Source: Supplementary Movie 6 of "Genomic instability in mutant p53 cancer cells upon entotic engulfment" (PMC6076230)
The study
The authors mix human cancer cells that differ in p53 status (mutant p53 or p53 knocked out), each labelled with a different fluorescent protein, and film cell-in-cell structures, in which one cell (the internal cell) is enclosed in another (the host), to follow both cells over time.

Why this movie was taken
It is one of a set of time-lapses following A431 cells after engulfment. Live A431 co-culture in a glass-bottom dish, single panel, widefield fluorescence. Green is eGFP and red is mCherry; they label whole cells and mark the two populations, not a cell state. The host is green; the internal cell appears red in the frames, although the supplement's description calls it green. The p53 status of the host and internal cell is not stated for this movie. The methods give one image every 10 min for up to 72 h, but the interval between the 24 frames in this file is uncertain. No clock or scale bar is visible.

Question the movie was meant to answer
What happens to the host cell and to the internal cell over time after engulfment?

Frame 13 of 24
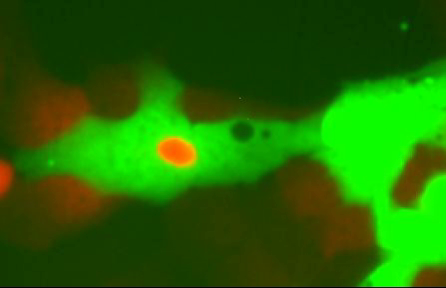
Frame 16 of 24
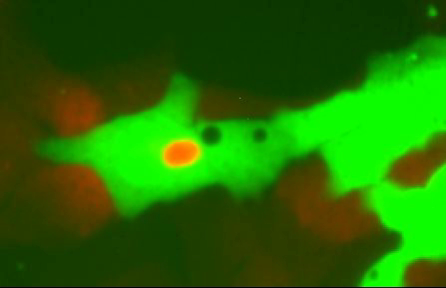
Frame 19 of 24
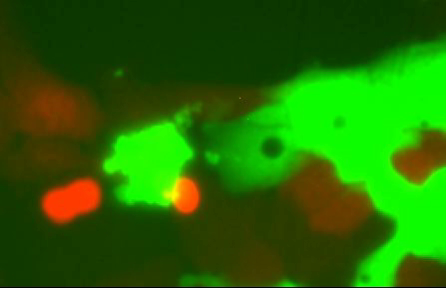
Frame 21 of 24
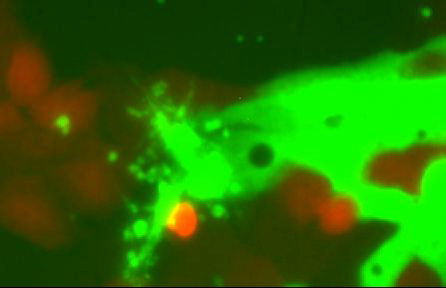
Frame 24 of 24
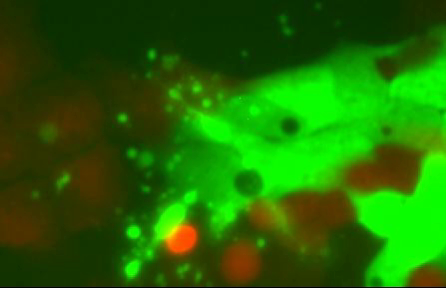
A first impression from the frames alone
The captive seems to leave at a local site at the edge while the host lobes, before the host breaks into pieces. Seen: the captive is a lens flush with the sphere's edge in frame 17. In frame 18 it sits in one lobe and is two-toned, with an orange core inside a yellower zone. By frame 19 most of it lies outside a host mass that is still one piece. Inference: the two-tone core could be the part with least host cytoplasm over it, so exit may start in frame 18 through thinned cortex. Release would then precede host fragmentation and might help cause membrane failure instead of resulting from it.

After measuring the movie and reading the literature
Captive cell surfaces as its host dies
In one filmed pair, a cell held inside another came to lie mostly outside its host's green body shortly before the host shattered, but the host was already lobed beforehand, and in another movie a captive protruded in the same way, was surrounded again, and the host lived.

The tests that would settle this claim, membrane integrity and death timing, cannot be run here: the movie has only whole-cell colours and frames roughly 50 minutes apart (inferred). What follows is one cancer cell enclosed in one host.

The sequence is real. At frame 17 the host is a near-perfect sphere with the captive flush at its edge. At frame 19 only 30% of the captive overlaps host green and its outer part is at background, while the main host body is still joined; it remains mostly outside in all six frames 19-24. Gross fragmentation follows, which does agree with the first reader.

The sign that exit begins in frame 18 does not hold. An orange core with a yellower rim is present in all 16 frames 1-16, because the captive displaces host cytoplasm. In frame 18 the green dip is shallower, and green surrounds the captive in all 24 directions tested. The host already has three lobes and, by eye only, faint blebs; an automatic count found none. Against my reading, 9 of 24 directions lacked a shell at frame 17, where saturation prevents a verdict.

Other movies weaken the idea that the captive kills by breaking out. In five host roundings inspected, the captive reached the edge in all five; three hosts survived and two died. In movie 7 the captive lies beyond the host's green for about seven frames, is ringed again, and the host lives. Exposure followed by break-up was clear in none of the five other movies. These comparisons are few, and movie 7's protrusion reversed whereas this one did not.

I favour host failure, perhaps a failed division, with the captive extruded or exposed as the host contracts (65% that failure came first or together). Mitosis is inferred from shape. Primary apoptosis is a serious rival, and a captive-led breach is unlikely but not excluded (about 12%).

The paper prints this cell already outside the host mass at 20.0 h, says captives sometimes escape dying hosts, and links p53-null host death to failed division. Inner-cell exit is known in entosis, and inner cells can outlast killed outer cells. What remains new is one coarsely sampled example of the intermediate step.

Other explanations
Rivals overlap, so the percentages do not add to 100.

1. Local breach by the captive that helps kill the host. FOR: exposure one frame before gross fragmentation; frame 17 edge not resolved. AGAINST: 24 of 24 directions green at frame 18, two-tone in 16 of 16 earlier frames, host lobed before exposure, non-lethal protrusion in movie 7. About 12%; not excluded.
2. No true release by frame 19: the captive bulges under a membrane that excludes GFP. FOR: 1 precedent, movie 7; captive stays against a green remnant to frame 24. AGAINST: not re-enclosed in 6 of 6 later frames. About 35% for frame 19. Untestable without a membrane marker.
3. Primary apoptosis, rounding not mitotic. FOR: heavy blebbing. AGAINST: smooth sphere then three lobes, resembling movie 8. About 40%.
4. Projection or saturation artefact. FOR: widefield, both channels saturate, chroma ringing. AGAINST: green at background over the outer captive in 6 of 6 frames. About 5% for the exposure; it does explain the uniform yellow of frame 17.
5. Active escape by a living captive. FOR: the paper reports captives sometimes escaping dying hosts. AGAINST: captive stays compact, small red fragment nearby at frames 19-20, not evident in the 25.5 h panel. About 10%; viability not measured.

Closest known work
Nearest: PMC6076230 (source, opened by passages): same cell and event, captives sometimes escaping dying hosts, host death following failed division. Left as new: only the step between the printed panels, in 1 pair. 
PMC5624876 (opened by passages): inner cell exited the vacuole in 4 of 13 traced MCF7 structures; same exit, not tied to host death. 
PMC9489212 (opened by passages): outer cells killed by T cells while inner cells stay intact and later disseminate; different trigger, no edge-exit step in passages read. 
PMC5505699 (opened by passages): outer cell prone to division failure, inner cell mostly dies; no exit at host death in passages read. 
PMC9816111 (abstract only, not opened): cell-in-cell structures in dividing cells with abnormal cytokinesis.

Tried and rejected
Two-tone core as thinning: rejected; present in 16 of 16 frames 1-16 and shallower at 18. Exit beginning in frame 18: not supported in projection, 24 of 24 directions green; the same test finds 0 uncovered directions in frames 13-16, 16 of 24 at frame 19, and 9 of 24 at frame 17, where saturation makes it uninterpretable. Automated protrusion count: 0 at frame 18 despite faint blebs by eye, so it neither confirms nor excludes early blebbing. Total host green as a leak test: not usable, because green saturates and neighbours enter the window. Sector-coverage count in movie 7 used threshold 0 and is uninformative as a count; raw sector values were read instead. Movie 8 as a repeat of exposure then death: not claimed, the captive's identity is unclear after frame 44.

